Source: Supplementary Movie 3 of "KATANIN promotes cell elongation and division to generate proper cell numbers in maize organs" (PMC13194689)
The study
The authors study maize plants carrying mutations in the two genes for the KATANIN p60 subunit, Dcd3a and Dcd3b, and examine growth, microtubules and cell division. Before mitosis, plant cells form a preprophase band (PPB), a microtubule array at the future division site; later the phragmoplast, another microtubule structure, carries out cytokinesis.

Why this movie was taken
It is one of a set following symmetric divisions that start from PPBs of different shapes. This one shows a dcd3a-2 dcd3b-1 double mutant (likely loss of function) cell chosen because its PPB is one-sided. The tissue is living leaf epidermis from near the ligule of a 4-week-old plant, mounted in water. Green is microtubules (CFP-TUBULIN); magenta is TAN1-YFP, which the authors use at the cell cortex as a proxy for the former PPB location. Spinning disk confocal, one panel, one frame per 10 min; printed clock (h:min:s) from 00:00:00 to 04:20:00. Scale bar 10 µm.

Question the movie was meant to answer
When a cell starts with a one-sided PPB, how does its division proceed, and where is the new division plane placed?

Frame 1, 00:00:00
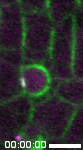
This cell is still preparing for mitosis. Its nucleus is intact and sheathed in a dense layer of microtubules, as expected in late preprophase or prophase, and no spindle has formed. CFP-TUBULIN and TAN1-YFP overlap in one short patch at the cortex, on the flank where the nucleus lies close to the wall. The opposite flank has no matching patch, so in this optical plane the PPB is one-sided.

Normally, a PPB encircles the cell and would be cut at both flanks. It disassembles as the spindle forms, but proteins such as TAN1 stay at the cortex and mark the division site. After the chromosomes separate, the phragmoplast builds the cell plate from the middle outward and is guided to that site. KATANIN severs microtubules, and in other plants its loss leaves cortical arrays poorly aligned and PPBs abnormal. An incomplete band is therefore plausible here, though one cell cannot prove the cause.

The mutant thus provides a test, with one edge of the future plate marked and the other apparently unmarked. The movie will show whether TAN1 persists on one side, whether the spindle and phragmoplast still work, and whether the new wall meets the marked cortex, and where its other edge attaches.

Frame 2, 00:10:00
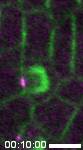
The cell has entered mitosis: within 10 minutes the PPB microtubules have disassembled while the cortical mark they left persists. CFP-TUBULIN has disappeared from the cortical patch, but TAN1-YFP remains there as a compact spot of about the same length, so TAN1 no longer needs those microtubules to stay in place. No TAN1 patch has appeared on the opposite flank.

The smooth perinuclear sheath has become a thick, C-shaped mass, and tubulin now extends into the former nuclear space, where the faint YFP haze has faded. The nuclear envelope has therefore probably broken down, letting microtubules reach the chromosomes, which are unlabelled here. This looks like early prometaphase, before two clear poles form.

The array is lopsided, densest away from the TAN1 patch. In other plant cells the PPB helps organise a bipolar spindle, so a one-sided PPB may contribute to this asymmetry, but a passing stage of assembly could also explain it.

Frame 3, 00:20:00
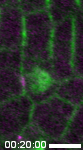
The mitotic cell is turning its perinuclear microtubule shell into a spindle. The C-shaped mass has broken up within 10 minutes, and CFP-TUBULIN now fills much of the former nuclear region as a mottled, more compact array. This strengthens the case for nuclear envelope breakdown. The small dark gaps may be unlabelled chromosomes among the microtubules, although the signal is too blurred to be sure.

No two poles or clear spindle axis are visible, so the cell is probably still in prometaphase, with microtubules capturing and sorting chromosomes. The array remains denser away from the TAN1 flank, with only a weak haze of tubulin reaching toward it, so the asymmetry has outlasted the shell.

TAN1-YFP still marks the same stretch of cortex but is dimmer. Some protein may have been lost, or the patch may have shifted slightly out of focus. The opposite flank still has no detectable TAN1 patch.

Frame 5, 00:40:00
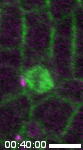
The cell is organising its microtubules into a spindle, but the axis looks tilted. By 00:30 CFP-TUBULIN has spread to the TAN1-marked flank, so much of the earlier lopsidedness was a passing stage of assembly, although the far side remains denser. By 00:40 the mottled array has resolved into oblique bundles in two masses, separated by a darker zone. That zone probably holds unlabelled chromosomes gathering between two half-spindles, which suggests late prometaphase or metaphase; sharp poles are still not visible.

A spindle normally lies roughly perpendicular to the PPB plane. Here the bundles slant across the cell and one mass abuts the TAN1 patch, so one end may face the marked cortex. With only one side marked, orientation cues may be unbalanced, but limited space could also tilt the spindle.

TAN1-YFP is bright again at the same site, so its dimming at 00:20 was probably a focus or signal fluctuation rather than loss. The opposite flank remains unmarked.

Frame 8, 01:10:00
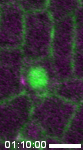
The cell has replaced its tilted spindle with a compact array that is probably a young phragmoplast, so chromosome separation most likely fell close to 01:00–01:10. At 00:50 CFP-TUBULIN was still mottled; by 01:00 it formed two crescents with centres about 6 µm apart across a dim zone, on an axis roughly 50° from the cell's long axis. These are probably the halves of a late spindle, in metaphase or anaphase. Polar caps on an intact nucleus would look similar, but the nuclear YFP lost by 00:10 has not returned.

Within the next 10 minutes the microtubules gathered into one smaller, brighter block about 6 µm across. Faint tubulin arcs lie beyond both ends, nearly in line with the cell's long axis, perhaps behind the separated chromosomes. A companion cell with a normal PPB shows the same block and arcs 10 minutes before its phragmoplast splits into two edges. No midline is visible yet and chromosomes are unlabelled, so a late spindle remains possible.

The arcs suggest that the tilt is already being corrected. In Arabidopsis katanin mutants, spindles rotate away from the PPB plane and the young phragmoplast swings back (PMC5443160). TAN1-YFP persists at its original site, somewhat dimmer and about 2 µm from the array; the opposite flank remains unmarked.

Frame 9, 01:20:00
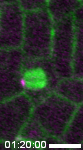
The young phragmoplast has broadened and come against the marked cortex, so cytokinesis is probably under way. In 10 minutes the array has become wider and more block-like, about 7 µm across, and its near edge has moved more than 1.5 µm to meet the TAN1 patch. CFP-TUBULIN now forms two dense zones with a thin, incomplete dimmer seam between them, running across the cell and ending close to TAN1. In a phragmoplast the seam is the midline, where opposing microtubule sets meet and vesicles build the plate.

A metaphase spindle with unlabelled chromosomes along the seam is less likely, because the array is short and broad across the cell, unlike the oblique spindle at 01:00. Outward growth over the next frames would decide it.

The seam lies almost straight across the cell, so the division plane is now roughly aligned with the marked site and little of the spindle's tilt remains. An edge that anchors at the PPB site steadies the rest of the phragmoplast in Arabidopsis katanin mutants (PMC5443160); the contact with TAN1 may do that here. TAN1-YFP is bright again, so the mark is retained. The opposite flank remains unmarked and well beyond the array.

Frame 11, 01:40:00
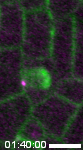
The cell is in cytokinesis, and its phragmoplast is now expanding one-sidedly. Within 10 minutes the solid array thinned at its centre, and by 01:40 CFP-TUBULIN on the TAN1 side had fallen to a faint haze, leaving a bright crescent that faces the unmarked flank. Phragmoplasts typically lose microtubules where the plate is maturing or has reached the cortex and keep them at the growing edge. The marked side has therefore probably attached first, though the plate itself is unlabelled.

The far edge advanced only about 1.3 µm in 20 minutes. In a companion cell with a normal PPB, each edge covers about 1.5 µm in 10 minutes. Katanin mutants of Arabidopsis also expand their phragmoplasts slowly (PMC5443160), so reduced severing is a plausible cause, but two cells cannot establish it.

The outward growth from a thinning centre settles that the array at 01:20 was a phragmoplast. TAN1-YFP has condensed from a short bar into a rounder spot, from about 2.8 µm long in mitosis to under 2 µm, consistent with the division site narrowing during telophase. No TAN1 awaits the advancing edge, so its attachment point is still open.

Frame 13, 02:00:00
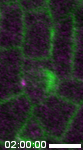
The phragmoplast has kept travelling away from the marked cortex and has now come close to the opposite flank, perhaps touching it. Its leading edge advanced about 1.8 µm in 20 minutes, most of it after 01:50, so the advance is uneven rather than steadily slow. The trailing edge followed by about the same distance, and the haze of CFP-TUBULIN behind it has nearly vanished. The array is therefore turning over: microtubules are probably polymerising at the front and being lost where the plate is maturing. This suggests that loss can proceed when KATANIN function is probably absent, perhaps through ordinary depolymerisation.

The crescent is still about 7 µm long across the presumed plate, and its middle lies nearly level with TAN1. The division plane thus appears to be holding a fairly straight course from the marked site, although the plate itself is unlabelled. TAN1-YFP is dimmer but still confined to the original flank. None is detectable ahead of the array, so local TAN1 does not appear necessary for this advance; final attachment is not yet shown.

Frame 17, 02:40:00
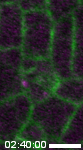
The phragmoplast has reached the flank opposite TAN1 and is coming apart, so cytokinesis is probably finishing there. Its leading edge made a last advance of about 0.8 µm by 02:10, then nearly stalled at the cortex, so contact probably came after 02:00. The trailing edge closed up until 02:20, and the crescent then dimmed until only weak CFP-TUBULIN lined that flank at 02:40. Stalling before disassembly fits a plate that has met the parental wall, although the plate is unlabelled.

The array arrived nearly level with the TAN1 spot, close to a neighbouring cell's wall junction. A one-sided mark can thus accompany a fairly straight division, perhaps guided by the attached edge or by cell geometry. TAN1-YFP never became detectable at the arrival site. In maize dcd1 mutants TAN1 accumulates anew where misplaced plates fuse (PMC11234383), but no such recruitment is seen here. Faint YFP has instead returned inside both daughters, with a speck in the lower one from 02:20 to 02:40; their nuclei are probably re-forming, and the speck may be a nucleolus.

Diffuse tubulin and a short oblique bundle near the TAN1 flank have appeared at 02:40. They may be early interphase arrays rebuilding as phragmoplast tubulin is released, but a focus change could also reveal them.

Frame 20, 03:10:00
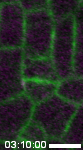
The cell has been partitioned in this plane, and the two daughters now seem to be building cortical microtubules along their shared new wall. By 02:50 the tubulin at the far flank was diffuse, while a bright CFP-TUBULIN cluster had appeared mid-plane. By 03:00 the far haze had largely gone and the cluster was stretching along the division plane. By 03:10 a thin, continuous line joins both flanks. The two daughter cortices lie too close to resolve, and the wall itself is unlabelled.

The cluster may be new microtubules nucleating beside the plate, or late phragmoplast still finishing there or at another depth. The oblique bundle at 02:40 did not last, so it is weak evidence for interphase rebuilding.

The new wall is nearly straight and only slightly tilted. It meets one flank about 1.2 µm from the centre of the TAN1 spot, still within the stretch TAN1 first marked, and the other, never visibly marked, near the neighbour's wall junction. One-sided marking thus did not prevent a complete-looking partition. TAN1-YFP has faded to a weak cortical spot, about a third of its early mitotic brightness, as expected when a used division site is cleared, although bleaching may contribute.

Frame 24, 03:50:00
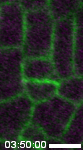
Both daughter cells now appear to be settling into interphase, with cortical microtubules accumulating along the new wall. CFP-TUBULIN was brightest about a third of the way from the TAN1 flank until 03:20. The part of the wall toward the unmarked flank then strengthened by about half relative to 03:10 and by 03:50 is the brightest stretch, while the part beside the marked flank has hardly changed. The adjoining wall of the lower daughter near the unmarked flank and the upper daughter's cortex beside the marked flank also brightened. The wall filled in last where the phragmoplast finished last, which may simply reflect the order of plate completion. This persistent lining, with no travelling front, favours new cortical arrays over a late phragmoplast, although the two daughters' arrays still merge optically.

The wall holds its position, bending slightly near the neighbour's junction, so I see no correction of its placement after attachment. TAN1-YFP was still a small spot at 03:20, centred about 1 µm below the wall's attachment. It weakened through 03:30–03:40, and only a trace, about a fifth of its brightness at 00:10, remains by 03:50. Loss of TAN1 from the used site is likely, though bleaching may contribute.

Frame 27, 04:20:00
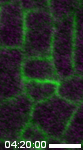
The two daughters have changed little in these 30 minutes and appear settled in interphase. CFP-TUBULIN still lines the whole new wall, more strongly than most older walls, with no gap, expanding front or spindle. The lining stays strongest toward the unmarked flank and weakest beside the marked one, a pattern fixed since 03:50. Such stability supports cortical arrays of both daughters lying back to back, rather than unfinished phragmoplast. The last trace of TAN1-YFP was lost by 04:00 and neither end shows it since, consistent with clearance from the used site, although bleaching remains possible.

The wall has kept its position and slight tilt. It meets one flank near the former TAN1 mark and the other, never visibly marked, about 1–1.5 µm from the neighbour's wall junction. In this plane, then, a one-sided PPB was followed by apparently complete cytokinesis, with the phragmoplast finishing on the marked side first and then crossing to the unmarked one. The attached edge or cell geometry probably guided the free edge, but marks at other depths cannot be excluded, and one cell cannot show how accurate such placement usually is.

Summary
Plant cells mark a division site with a PPB before mitosis, and the phragmoplast later builds a cell plate that is guided there. In this double-mutant cell, PPB microtubules and TAN1-YFP overlapped on one flank only (00:00), beside an intact nucleus. By 00:10 the PPB microtubules and the nuclear YFP had gone, so the nuclear envelope had probably broken down, but TAN1 stayed at the cortex. The perinuclear shell became a mottled array (00:20–00:50), then two crescents on an oblique axis (01:00), probably a late tilted spindle, and then a compact block that was probably a young phragmoplast (01:10). The exact time of anaphase stays unresolved, because chromosomes are unlabelled. A two-zone phragmoplast, now nearly straight across the cell, touched the marked flank at 01:20. By 01:40 its microtubules had been lost there, leaving a crescent that crossed toward the unmarked flank, arrived after 02:00 and was disassembling by 02:40. From 03:10 a continuous CFP-TUBULIN line spanned the cell; it persisted to 04:20, probably as back-to-back cortical arrays of two interphase daughters. TAN1 faded to a trace by 03:50 and was undetectable from 04:00. KATANIN is thus probably dispensable for completing these steps, though perhaps not for their speed or accuracy.

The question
The movie answers this clearly for how division proceeded, but only partly for placement. The one-sided PPB (00:00) was followed by a tilted mitotic array (00:40–01:00), a phragmoplast that aligned with the mark (01:20), finished on the marked side first, then expanded toward the unmarked one (01:40–02:40). The nearly straight new wall (04:20) meets the marked flank within the stretch first labelled by TAN1, near its upper end, about 1–1.5 µm from the TAN1 spot at 03:10–03:30. Its other end meets cortex where no TAN1 was detected, close to a neighbour's junction. This fits work on the same mutants reporting that incomplete PPBs do not misorient symmetric divisions (PMC13615675). No second mark appeared in this plane, but other depths are unseen, and one cell cannot establish placement accuracy.

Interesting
First, the nucleus lay against the marked flank from the start. In asymmetric divisions of the same mutants, nuclei also sit closer to the stronger side of an incomplete PPB (PMC13615675). Phragmoplast asymmetry may therefore reflect an off-centre nucleus rather than the missing mark. The position is clear, the cause uncertain; compare off-centre nuclei with complete and one-sided PPBs, or displace nuclei by centrifugation.

Second, the division was slow and self-correcting. The free edge crossed about 4 µm in 50 minutes without detectable TAN1 ahead, whereas each edge moved about 1.5 µm in 10 minutes in a companion cell with a normal PPB. Nuclear breakdown to compact phragmoplast took about 60 minutes, against 30. The spindle tilt had largely gone once the phragmoplast reached the mark; Arabidopsis katanin mutants likewise expand slowly and realign once one edge anchors (PMC5443160). The movement is well supported, the role of severing and anchoring is a guess; measure rates in many wild-type and mutant cells, cut the anchored edge with a laser, and compare walls with shape-based predictions in 3D.

Third, the new wall stayed lined with more tubulin than most older walls for over an hour, most strongly toward the unmarked flank, where the phragmoplast finished last. Two adjoining cortices could explain the enrichment, but without KATANIN new arrays might also turn over slowly. I am confident of the enrichment, not of the mechanism; use FRAP, plus-end tracking and a plate dye in mutant and wild type.

